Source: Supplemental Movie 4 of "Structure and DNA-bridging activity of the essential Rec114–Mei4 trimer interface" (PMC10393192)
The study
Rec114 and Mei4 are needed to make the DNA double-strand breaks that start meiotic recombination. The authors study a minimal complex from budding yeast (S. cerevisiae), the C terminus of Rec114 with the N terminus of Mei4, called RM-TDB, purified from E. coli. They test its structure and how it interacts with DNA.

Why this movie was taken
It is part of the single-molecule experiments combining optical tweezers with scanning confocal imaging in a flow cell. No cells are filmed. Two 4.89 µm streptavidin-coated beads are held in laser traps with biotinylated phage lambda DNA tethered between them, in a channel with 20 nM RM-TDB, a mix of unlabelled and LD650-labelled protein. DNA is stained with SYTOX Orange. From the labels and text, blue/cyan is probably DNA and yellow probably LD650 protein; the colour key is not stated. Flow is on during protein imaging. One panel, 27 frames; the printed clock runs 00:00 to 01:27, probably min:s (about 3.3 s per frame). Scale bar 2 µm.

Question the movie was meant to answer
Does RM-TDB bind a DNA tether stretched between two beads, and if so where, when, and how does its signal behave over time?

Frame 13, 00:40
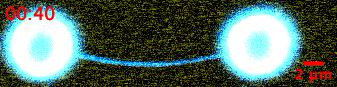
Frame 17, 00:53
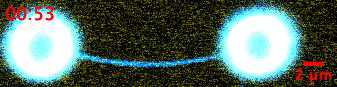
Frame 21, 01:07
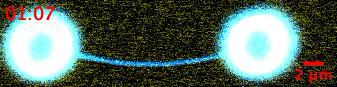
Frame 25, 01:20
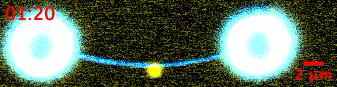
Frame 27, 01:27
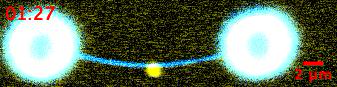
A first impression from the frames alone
RM-TDB assembly arrives on the DNA whole, between two scans, after more than a minute with no lasting focus. Frames: at 01:17 the duplex carries no LD650 focus. At 01:20 a saturated body roughly 1.4 µm across is in place, and it stays at 01:23 and 01:27. No precursor grows at that site in earlier scans. Knowledge: 20 nM supplies too few free complexes nearby to build such a body in about 3 s. Inference: the DNA captured a preformed, multivalent condensate or aggregate, which held where single contacts had not lasted. Assembly could then happen before DNA engagement. An off-pathway aggregate or a labelled contaminant remains a real alternative.

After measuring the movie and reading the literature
Bright protein clump abruptly lands on stretched DNA
In one movie, a bright clump of a meiotic protein fragment appears between two scans on a stretched DNA molecule and stays put; the source paper already reports this and infers that such clumps existed before the DNA caught them, possibly as aggregates.

What this movie cannot show comes first. It holds one event and three scans after it, with a clipped display and 3.3 s between scans. It has no filtered stock, binding-dead mutant or flow record.

Within those limits the observation is right. A bright RM-TDB body is absent from its site in all 24 earlier scans and present in the last three, with 151, 143 and 143 bright pixels. The signal jumps from within 1.5 to over 29 background SD without a precursor that grows, then holds its place and does not brighten. Clipping makes 1.4 µm an upper limit on size.

The likeliest reading is capture of a body made before it met the DNA. Arrest of growth just after arrival, with free protein present, supports it. In Movie 5, where the DNA dangles, the signal roughly triples after it first appears, so the measurement can detect growth. The reader's further argument, that 20 nM is too little protein, does not stand: the number of molecules in a clipped spot is unknown, and diffusion could bring thousands to a small target in one interval (my estimate). Fast condensation followed by arrest therefore remains possible.

Two mechanical details accompany arrival. The body sits 0.3-0.5 µm downstream of the duplex, allowing for registration. The tether also bows further at the same scan, by 0.68 pixel on average against at most 0.26 in any earlier interval. Drag on the body would explain both, but this is inference. The beads also moved 0.31 pixel, and the shape of the shift does not separate a point load from a change in flow. DNA stain does not rise at the site, though yellow may hide some blue. One bright line far from the DNA, in 1 of 27 frames, may be a passing particle.

None of the four other movies is a replicate. The paper supplies the repeats: sudden foci in four of eight trials, already maximal when first seen, read as capture of rare pre-existing assemblies that may be nonspecific aggregates. Its Figure 5G plots this event with an 83 s wait, Figure 5H and Figure S12 the contrast with growth on dangling DNA and the waiting times. It too concedes fast condensation. The preprint says the same.

The finding is real, reasonably interpreted and already published. Only the bow step and offset were not found in the text read, and they rest on one uncalibrated event.

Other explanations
1. Rapid condensation on the DNA within one frame interval, then arrest: about 14%. For: permitted by the supply estimate; not excluded by the authors, who suggest limited DNA slack as the stop. Against: no stain rise, body centred off the DNA, no later rise, each with the limits given above.
2. Free-dye aggregate or labelled contaminant without RM-TDB: about 5%. For: no dye-only or mutant control on tethers was found. Against: size exclusion after labelling and a labelled Mei4-ybbR band (S10A); force transitions in protein-bound DNA (S12D-F), though not measured on this tether.
3. Display or splice artefact: under 1%. Three scans at one place, with a simultaneous step in the DNA channel; negligible crosstalk shown by laser switching on another tether (S12B).
4. For the bow step only: a flow change coincident with arrival. Beads moved 0.31 px. A uniform plus triangular shift (as from a midspan load) fits hardly better than uniform plus parabolic (as from flow along the whole tether): residual 3.29 against 3.58, so shape does not decide.

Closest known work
PMC10393192 (source, opened by passages): the same event, inference and caveats. Nothing of the stated finding is left as new; only the bow step and downstream offset were not found there.
PMC9882322 (bioRxiv preprint, opened by passages): same sentences on pre-existing assemblies and preformed aggregates.
Not opened, abstract openings only: PMC8879225 (HIV-1 NC, tweezers and imaging, several DNA-binding modes) and PMC8299390 (ParB, tweezers and confocal). Similar instruments, different proteins; no claim is rested on them.

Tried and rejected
- Growing precursor: none in 24 scans, while the same measure gives 29 SD for the focus.
- Splice or repeated frames: negative.
- Like bodies in Movies 1, 2 and 3: at most 4 px of saturated yellow, near a bead in Movie 1.
- DNA gathered at the focus: no rise over all 27 frames, limited by possible masking in the merge.
- Point-load shape of the bow step: inconclusive.
- 1.4 µm as a physical diameter: rejected, display clipped.
- 20 nM cannot supply the body: rejected as stated, molecule number unknown.
- More transits like frame 10: none in the other 26 frames, so 'passing bodies are common' is not claimed.
- Literature: no close match beyond the source and preprint.

